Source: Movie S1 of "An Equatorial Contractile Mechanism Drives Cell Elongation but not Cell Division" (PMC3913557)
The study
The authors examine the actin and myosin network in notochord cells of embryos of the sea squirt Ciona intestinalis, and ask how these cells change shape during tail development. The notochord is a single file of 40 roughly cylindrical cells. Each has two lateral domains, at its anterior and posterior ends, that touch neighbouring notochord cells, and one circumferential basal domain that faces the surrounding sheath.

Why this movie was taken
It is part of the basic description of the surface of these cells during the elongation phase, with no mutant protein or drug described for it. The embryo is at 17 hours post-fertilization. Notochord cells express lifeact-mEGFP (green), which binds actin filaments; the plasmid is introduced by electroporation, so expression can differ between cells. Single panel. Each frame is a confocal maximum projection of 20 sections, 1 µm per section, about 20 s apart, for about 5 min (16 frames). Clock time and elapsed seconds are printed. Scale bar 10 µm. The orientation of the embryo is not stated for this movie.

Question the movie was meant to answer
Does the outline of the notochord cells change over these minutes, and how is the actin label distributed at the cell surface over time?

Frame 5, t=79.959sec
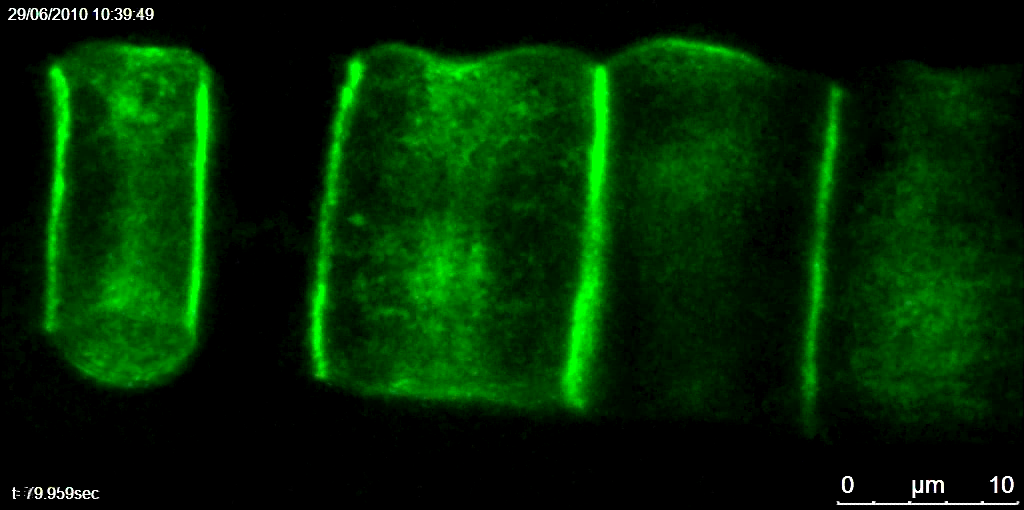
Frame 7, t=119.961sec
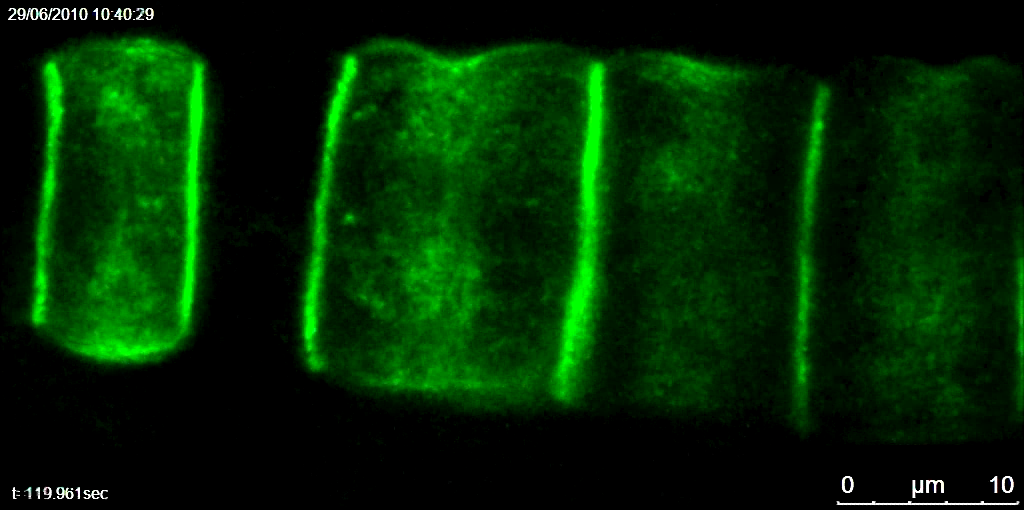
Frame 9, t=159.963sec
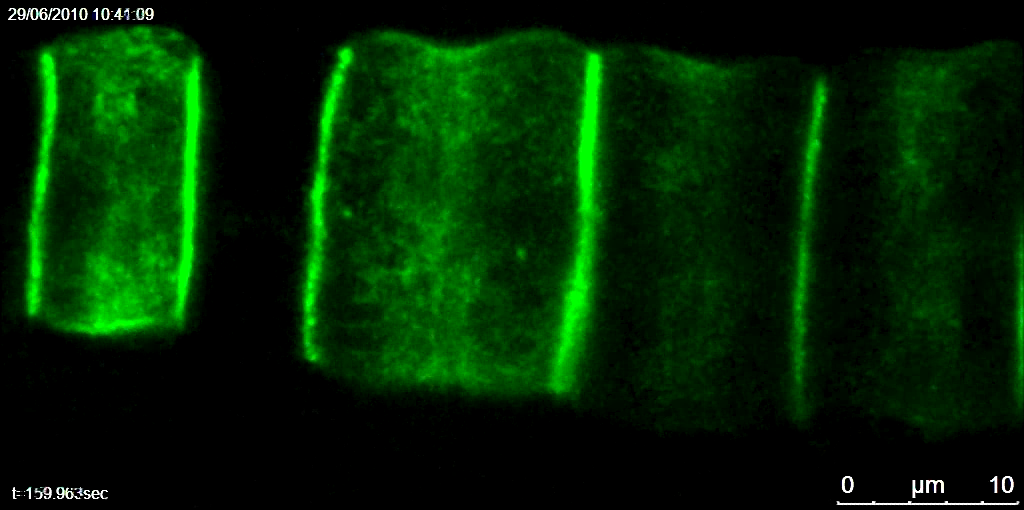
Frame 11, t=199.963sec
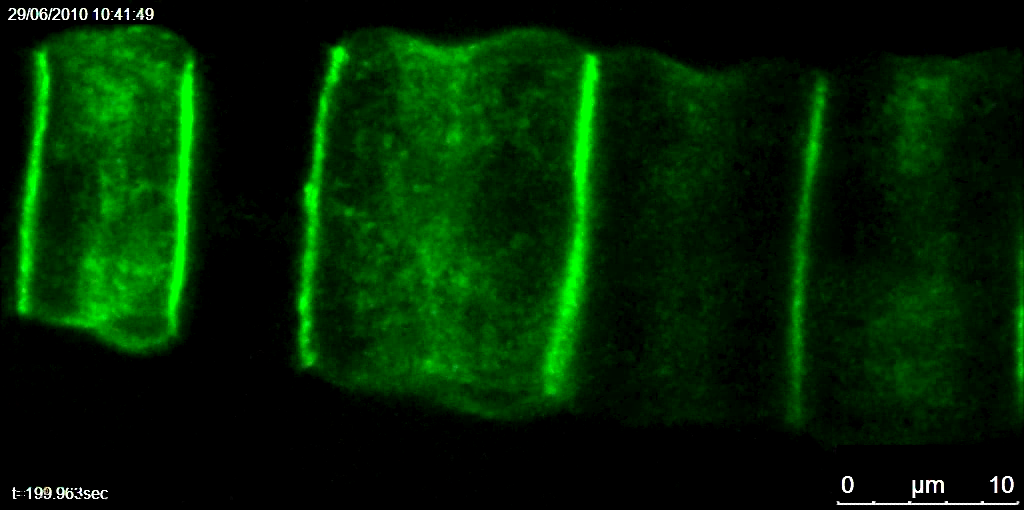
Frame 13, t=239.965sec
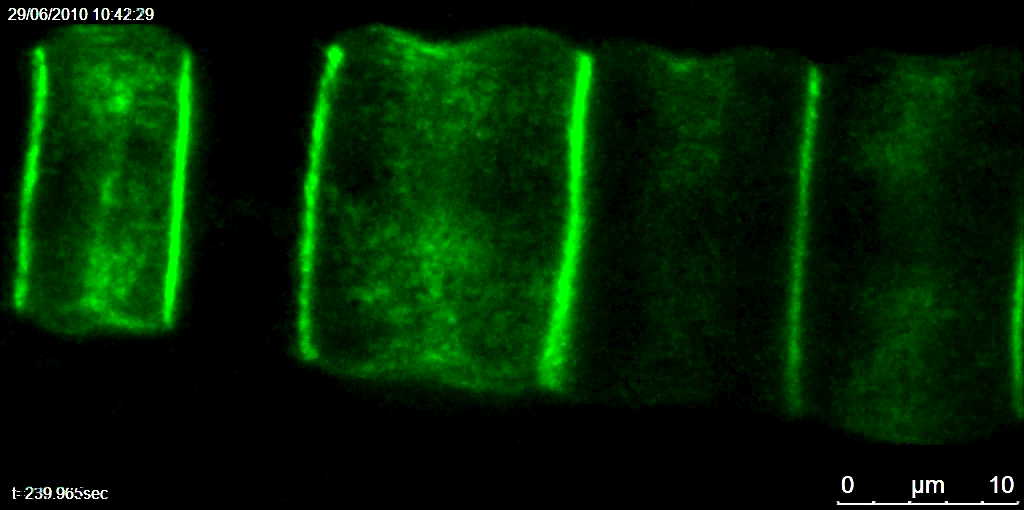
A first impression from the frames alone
An actin line stays at the dome's base while a second thin rim forms outside it. Seen: at 180 and 300 s the isolated cell keeps a strong actin edge across the base of a new dome with a dim outer rim. The brightest cell does the same at 260 s, and a fainter line is present at 80 s. At 180-200 s the outer rim gains actin as the base line fades, and rim and old line bound a dark lens. Inference: membrane peels from a largely intact cortex, a new cortex assembles outside it, and the old one is dismantled. That points to weak membrane-cortex attachment rather than rupture. In a maximum projection, unblebbed surface at another depth would look the same.

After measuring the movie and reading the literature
Double actin line at bleb base: probably projection
In one sea squirt notochord cell, three blisters show a bright actin line at their base with a dimmer shell outside it, but five other blisters in the movie lack a clear line at the old edge, and flattened image stacks cannot tell an old cortex left behind from unblistered surface at another depth or moment.

The test this claim needs, both actin lines in one optical section with a membrane marker, cannot be run on these projections. What follows is what projections allow.

Notochord cells throw out rounded blebs from the surface facing the sheath. The first reader saw an actin line remain across the base while a dim shell outside gained actin, and inferred that the membrane peels off an intact cortex that is later dismantled.

A distinct line within 5 px (0.3 µm) of the former edge is present in 3 of 8 blebs, all in the isolated cell (180, 220-240 and 300 s), at about 75-96% of the earlier intensity. In the bright cell, including the reader's 260 s example, the edge stays but forms a step, not a line (2 of 8). Two blebs lose the strong line: the isolated cell at 80 s (231 to 89) and the one the authors marked at 40 s, where the expected old edge is dark. One is ambiguous. The outer rim gains actin during retraction in 5 of 6 blebs followed. Motion does not explain 180-200 s, though it does create a false dome at 20 s.

The dismantling step is not shown. It was measured in one bleb, where the inner line lost about 29% and an unblebbed stretch of the same edge about 24%; the inner peak also jumps deeper.

The cause is untested. A bleb on a cylinder leaves intact surface beside it in depth, which projects near the old edge. Simulated blebs with all old cortex removed still show rim, dark lens and inner boundary; tilted blebs, or stacks half scanned before inflation, give a bright straight line beneath a dim dome. The 180 s line fits this geometry (0.3-0.5 µm inward). Against it: the simulated in-plane line is weaker than the one seen, the 200 s shift is too large, and my fit at 80 s is unsafe because a similar peak preceded the bleb. A taut detached cortex would bow alike. I put projection at about 65% and a retained cortex at about 20%.

Five other movies offer no matched test.

The source paper already reports actin-poor inflation, suggests detachment, and shows actin recruitment during retraction; Figs 2 and 4 add nothing on blebs. The nearest paper opened describes a Dictyostelium actin scar, degraded as a new cortex forms, and argues from it against rupture. All that would be new is the same event in Ciona, which this movie cannot establish.

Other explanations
1. Old cortex left behind, later dismantled while a new one forms: about 20%. For: 3 blebs in one cell with a line within 5 px of the old edge at 75-96% of its intensity. Known in Dictyostelium. Against: 2 of 8 blebs lack a strong line, 3 more lack a separate one; fading is hardly more than the unblebbed control edge; simulation without old cortex gives the look. Untestable in projections.
2. Other cortical or equatorial actin taken for the line: about 15%. For: interior peaks of similar height, and pre-existing peaks near the 80 s line; likely at 200-220 s. Against: at 180 s the line is continuous with the unblebbed edge.
3. Whole-embryo motion: explains 20 s, rejected at 180-200 s.
4. Cortex rupture: neither supported nor excluded; loss of the line at 40 and 80 s would fit it, but would also fit a wide bleb.
5. Bleaching or display scaling: cannot make the rims rise, but may contribute to the line's fading.

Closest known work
Nearest opened: PMC5532237 (passages). Dictyostelium blebs leave an F-actin scar, degraded while a new cortex forms at the membrane; the intact scar is used to argue against rupture. Same as the reader's whole inference; differs in organism and in having an independent membrane outline. Left as new: only its occurrence in Ciona notochord, which is not shown here.
PMC3913557 (source, opened): same blebs, actin-poor inflation, actin recruitment.
PMC12699424 (short available text): new cortex forms while the old one is degraded.
PMC4612727 (opened, searched for 'bleb'): Ciona actin ring; only blebbistatin matched.
PMC4632591 (search opening only): retraction by a cortex re-formed inside the bleb.

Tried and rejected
Wall detection in frame 2 and wall-tip detection in frames 1, 2 and 5-8 were wrong; those straightened panels give no numbers here. Frame 2 as an example: rejected, motion ghost. My first claim that the 80 s line fits depth geometry: withdrawn, a similar peak was there one frame earlier. My first claim that the line 'fades as the rim gains' as evidence of dismantling: withdrawn, the control edge falls nearly as much. Displacement as a test: rejects only a rigid, static cortex. 50-8% edge width as a bleb counter: too dependent on cell brightness. Simulation uses assumed blur and brightness, so only shapes are relied on; some of its interior peaks are slice-sampling bands. Searches for a Ciona actin scar found none.

